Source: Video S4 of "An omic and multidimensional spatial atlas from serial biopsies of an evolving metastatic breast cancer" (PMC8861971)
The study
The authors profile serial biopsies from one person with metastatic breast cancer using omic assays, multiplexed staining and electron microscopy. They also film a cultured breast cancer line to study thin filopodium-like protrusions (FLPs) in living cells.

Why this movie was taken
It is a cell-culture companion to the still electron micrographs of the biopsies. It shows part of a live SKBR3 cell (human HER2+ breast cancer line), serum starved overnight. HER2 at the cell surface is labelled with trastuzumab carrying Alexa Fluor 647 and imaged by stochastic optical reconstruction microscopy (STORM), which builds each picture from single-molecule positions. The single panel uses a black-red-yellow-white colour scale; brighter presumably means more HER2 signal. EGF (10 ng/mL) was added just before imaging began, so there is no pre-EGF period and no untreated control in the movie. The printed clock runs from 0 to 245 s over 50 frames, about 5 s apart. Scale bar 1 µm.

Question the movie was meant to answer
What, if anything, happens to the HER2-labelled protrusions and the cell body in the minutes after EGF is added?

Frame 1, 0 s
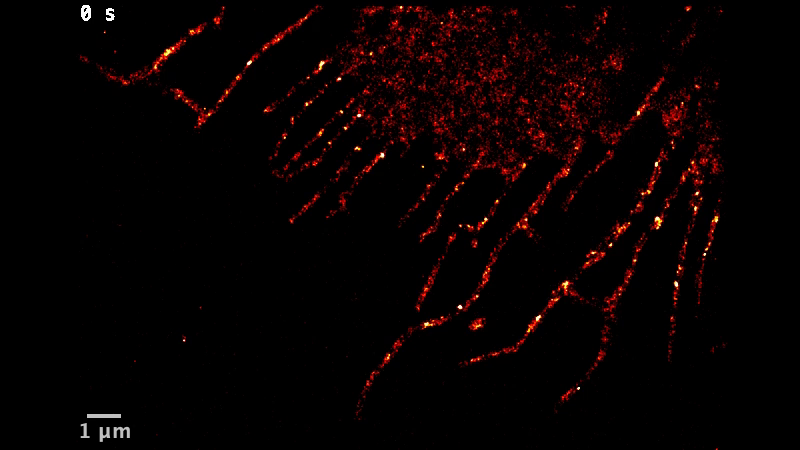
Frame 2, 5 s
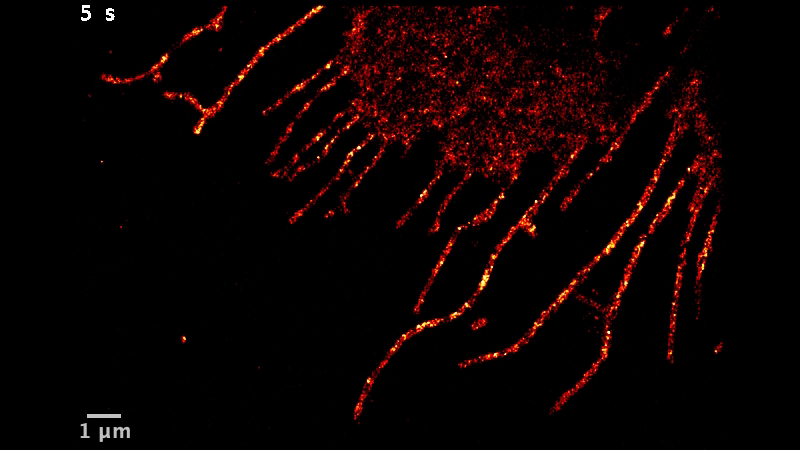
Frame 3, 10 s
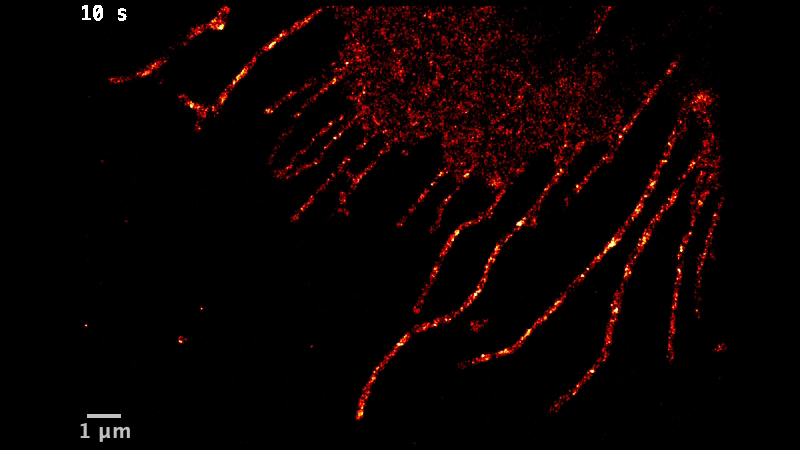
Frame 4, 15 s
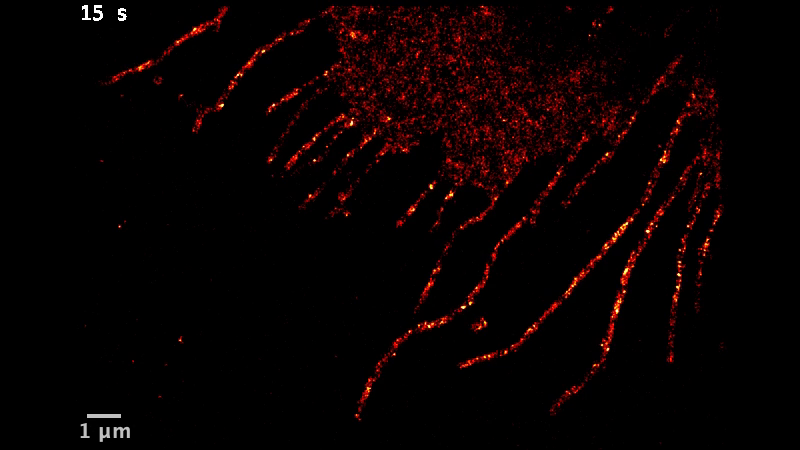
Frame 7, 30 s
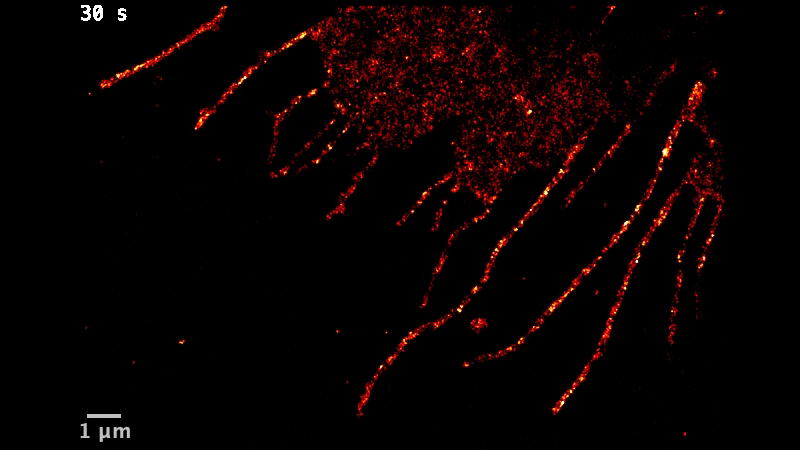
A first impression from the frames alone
A new strand reaches a tip site that its protrusion had left about 110 s earlier. Seen: this protrusion's tip stays at one place until 30 s, then draws in by about 1 µm by 35 s. The Y remnant later merges into the margin. At 145 s the advanced margin carries a short HER2 strand whose end lies, by eye, within about 0.2 µm of the tip site from 0-30 s. By 150 s only a bulge remains there. The notes describe old tips re-exposed after burial, but this site was vacated by retraction before the sheet arrived. Inference: a retracting tip may leave an adhesive patch that a later margin can catch. Chance overlap or a stretch of unsampled thin tube between 35 and 145 s are the main alternatives.

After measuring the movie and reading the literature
Brief strand meets an old tip, likely chance
In one cell filmed after EGF, one thin strand seen in one 5-second frame ended 0.1-0.2 µm from where another protrusion's tip had been until 30 s; the overlap is real, but matched random spots give a similar rate and nothing shows that the old spot was sticky.

First, the limits. The sticky-patch idea needs an adhesion marker, a membrane dye and more cells; none can be had here. The one test that could be run, comparing vacated tip sites with matched random sites, showed no excess. Everything below is one strand, in one frame, of one cell.

After EGF this SKBR3 cell spreads a sheet over a fringe of HER2-coated protrusions. The first reader saw a kinked protrusion withdraw and, nearly two minutes later, a new strand from the sheet end at the empty place.

That sighting is correct. The tip sits at the site until 30 s, in two positions about 0.2 µm apart, and is about 1.1 µm back by 35 s. The site then holds at most one bright pixel per frame until 145 s, when it holds 33. The strand end lies 0.07-0.22 µm from the old tip, depending on the definition. A fixed ring shows drift below 0.1 µm. A hidden HER2-positive tube is unlikely, since the emptied path is nearly blank while visible shafts are clearly sampled; a HER2-poor tube stays possible.

The meaning does not follow. A catch should hold, but this strand fills one frame; the site is then empty to the end, and the sheet never comes nearer than about 0.6 µm before drawing back. The strand arrives about 34 degrees off the old shaft. The edge makes many transient strands, and a random spot with the same exposure is met with probability about 0.16. Of nine hand-picked vacated sites two were met, against 0.90 expected. One is the discovery itself; the other is a short stub that may never have left. None of the five other exposed sites was met (about 0.6 expected).

Some results point the other way. For this strand in its own frame, chance is nearer 3%. Noisy detections inflate the random rate. Two hits are more than 0.90, though well within chance. A faint spot at 140 s near another old pause was not counted. So a modest preference is not excluded.

The paper reports the common behaviour: most tips stay and the body moves toward them. Figure S6B marks three other tips and ends at 90 s; Figure 6 has no STORM panel. The nearest published case is lamellipodia overrunning filopodial adhesions that remain in place. Retraction debris and cell footprints make a patch conceivable, but that is inference.

I conclude: a real single-frame overlap, most likely chance contact by an ordinary transient strand.

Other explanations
1) Adhesive patch or membrane/matrix footprint left by the tip and caught by a later margin (about 8%). For: close match, 15-30 s of tip dwell, traces known in other cells. Against: no HER2 remnant in the emptied site, no retention beyond one frame, different angle, 0 of 5 other exposed sites revisited. The deciding tests (adhesion marker, membrane dye, more cells) cannot be run here. 2) Fixed substrate feature that attracts any protrusion (about 6%): untestable without substrate imaging. 3) Continuous thin tube unsampled at 35-140 s (about 5%): a HER2-positive tube is unlikely since the path is near-blank while visible shafts give tens to hundreds of bright pixels; a HER2-poor tube cannot be excluded. 4) Drift or reconstruction artefact (about 3%): drift about 0.05-0.08 µm; no near-duplicate consecutive frames; raw localisations not available.

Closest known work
Nearest, opened in passages: PMC4167701 (Hu 2014): lamellipodia advance along filopodia, overrun the shaft integrin adhesions and typically pause at their distal end; same geometry, but the filopodium and adhesion stay in place, whereas here the tip had left. What would be new is only contact with an already vacated tip site, which rests on one frame. Others: PMC8861971 (source, opened): tips stay anchored. PMC6345628 (opened in passages): stable filopodial adhesions seed focal adhesions on lamellipodium advance. PMC5651867 (opened in passages): a filopodium's tip retracts and re-extends in a new direction, with vinculin/Arp2/3 at the turning sites; same protrusion, not a later margin. PMC8257581 (opened in passages): footprints bias whole cells to visited areas, at far larger scale. PMC6750930 (opened in passages): macrophage filopodia/lamellipodia leave adherent membrane particles; no recapture. PMC10431708 (abstract only): fibroblast tracks guide cancer cells.

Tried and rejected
Drift as source of the match: rejected with the ring. Unsampled HER2-positive tube: judged unlikely with shaft segments as positive control. Retracing of the old shaft: rejected, about 34 degrees apart. Repeat at other vacated tips: no excess over exposure-matched random sites; the short-stub hit may be a continuous stub. A bright spot at 140 s near (443,319), close to a neighbour's pause at 75-80 s, looks like a second match but is an isolated one-frame cluster and was not picked by the end detector (nearest automated end 0.68 µm); if counted it would favour the patch idea slightly. The site list was hand-picked and one site (short B) was uninformative because the mask covered it. The first body mask broke up the sparse late cell body and was replaced. Searches for re-use of a vacated filopodial tip site gave no direct report in titles and openings.

